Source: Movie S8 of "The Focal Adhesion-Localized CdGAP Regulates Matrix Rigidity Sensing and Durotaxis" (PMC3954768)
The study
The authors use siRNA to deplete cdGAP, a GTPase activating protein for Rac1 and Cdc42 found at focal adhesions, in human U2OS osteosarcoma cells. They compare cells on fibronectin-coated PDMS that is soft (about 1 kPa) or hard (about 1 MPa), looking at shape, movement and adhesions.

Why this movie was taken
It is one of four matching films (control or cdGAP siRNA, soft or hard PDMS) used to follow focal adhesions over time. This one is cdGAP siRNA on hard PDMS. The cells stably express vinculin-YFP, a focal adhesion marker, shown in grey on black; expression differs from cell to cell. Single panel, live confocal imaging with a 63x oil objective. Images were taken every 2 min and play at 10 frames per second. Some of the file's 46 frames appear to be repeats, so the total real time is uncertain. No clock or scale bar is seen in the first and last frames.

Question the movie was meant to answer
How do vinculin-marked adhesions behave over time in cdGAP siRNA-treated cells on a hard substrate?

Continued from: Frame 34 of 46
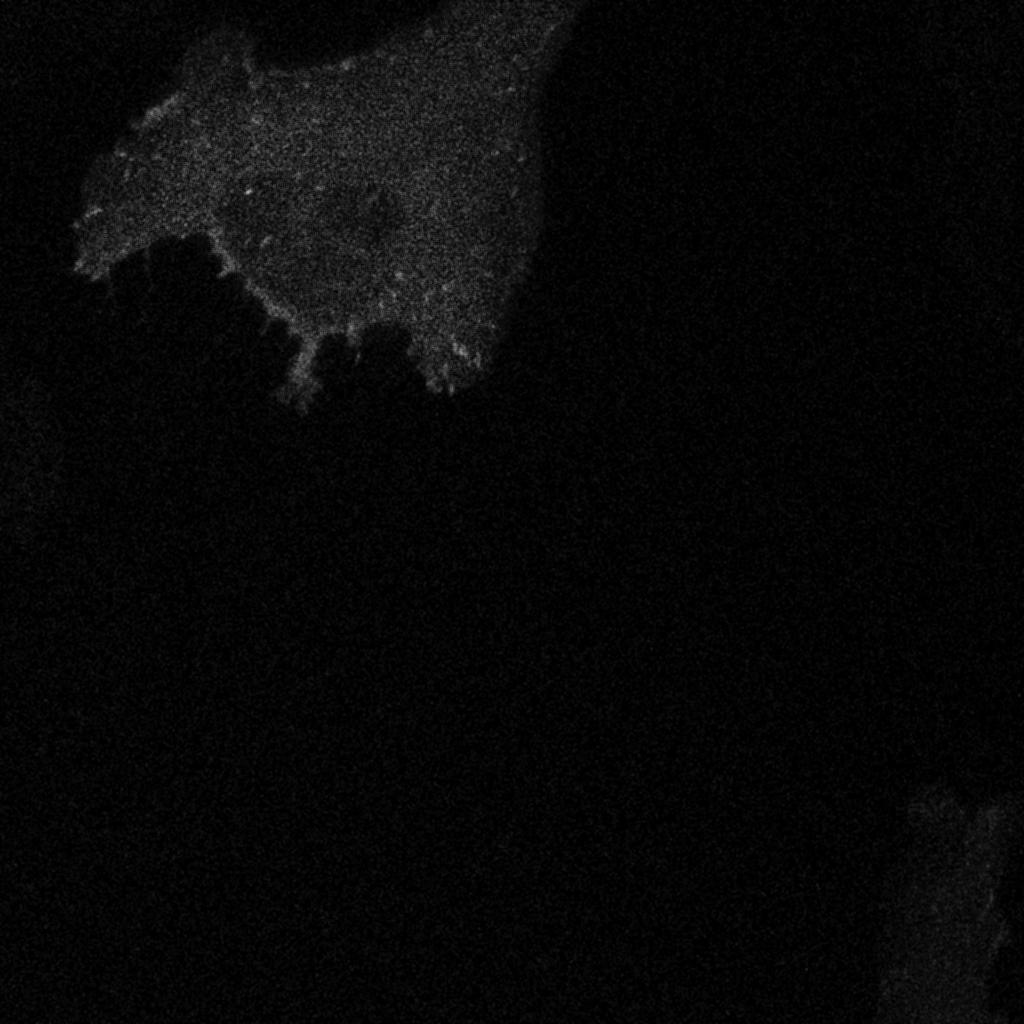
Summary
In this cell, vinculin reinforces integrin-based grips on stiff fibronectin-coated PDMS. Actin growth probably extends its lamellae, while myosin loads the grips and pulls the rear. No frames repeat, so times use the stated 2 min per frame.

The cell first edges toward its outer margin (frames 1-3, 0-4 min), then protrudes on its concave side (frames 5-9, 8-16 min) and loses its outer tails. It stretches between the strand and the neighbour-facing arm, with its waist narrowing (frames 9-13, 16-24 min). From frames 17 to 26 (32-50 min) the outer margin leads again, laying down short adhesions behind its rim as the arm collapses, refills and collapses again. From frames 26 to 34 (50-66 min) the long tail slips and recoils, and the cell moves toward the strand. It then pulls in its outer arm, draws its rear into retraction fibres and leaves the field by frame 46 (66-90 min).

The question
The movie answers this in part. In this cell, adhesions are mostly short, form just behind advancing rims and stay nearly fixed. Clear sliding was seen at withdrawing edges (frames 12-15), and it stopped when a lamella engulfed the adhesion. Some adhesions brighten as the rim passes (frames 17-20), but many fade beneath the body (frames 11 and 23). Others last longer, including one that vanished when the rear edge reached it (frames 13-15). Rear grips lengthen or cluster before failing (frames 5, 11-13, 28-31).

Turnover is fast beside the matched control film on hard PDMS. Of the 50 brightest vinculin spots, about 60% are found again in place one frame later and 21% three frames later, against 89% and 60% in the control (chance about 7-14%). The soft pair differs the same way (40% against 85% after one frame). This fits faster turnover without cdGAP, but it is one field per condition, noise may count as spots, and a faster-moving cell leaves its adhesions sooner. Cell type may matter: cdGAP-depleted podocytes had larger adhesions and moved more slowly (PMC9636259). Knockdown and Rac1/Cdc42 activity are not visible here, and focus shifts may alter brightness.

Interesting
1. Frequent repolarisation. The leading edge switches at least three times, and the nucleus ends about two nuclear lengths away by frame 38. The control cell also protrudes in several places at once, yet its nucleus moves only about half a length in 40 frames and successive outlines overlap by 92%, against 67% here. What differs is therefore whether fronts displace the cell, perhaps because excess Rac1 or Cdc42 activity meets weaker anchorage. The switching is clear; the cause is a guess. Test with activity biosensors, scoring front number and lifetime in control, knockdown and siRNA-resistant cdGAP rescue cells.

2. Different fates under the body. Some adhesions fade beneath the cell while others last, even under the nucleus (frames 13, 26-28, 34). Local load or alignment with stress fibres might protect them. I am moderately sure of the difference. Test with TIRF of vinculin and actin plus traction force microscopy, then mild myosin inhibition.

3. Vinculin along inward-curved rear margins between grips (frames 28-34). This rim is about twice as bright as the cytoplasm at first and about one and a half times later. A contractile actin arc might recruit vinculin, but thicker cytoplasm or folded membrane could look the same. My confidence is low. Test by imaging actin, myosin and a volume marker together, using a vinculin tension sensor, and cutting the arc by laser to measure recoil.

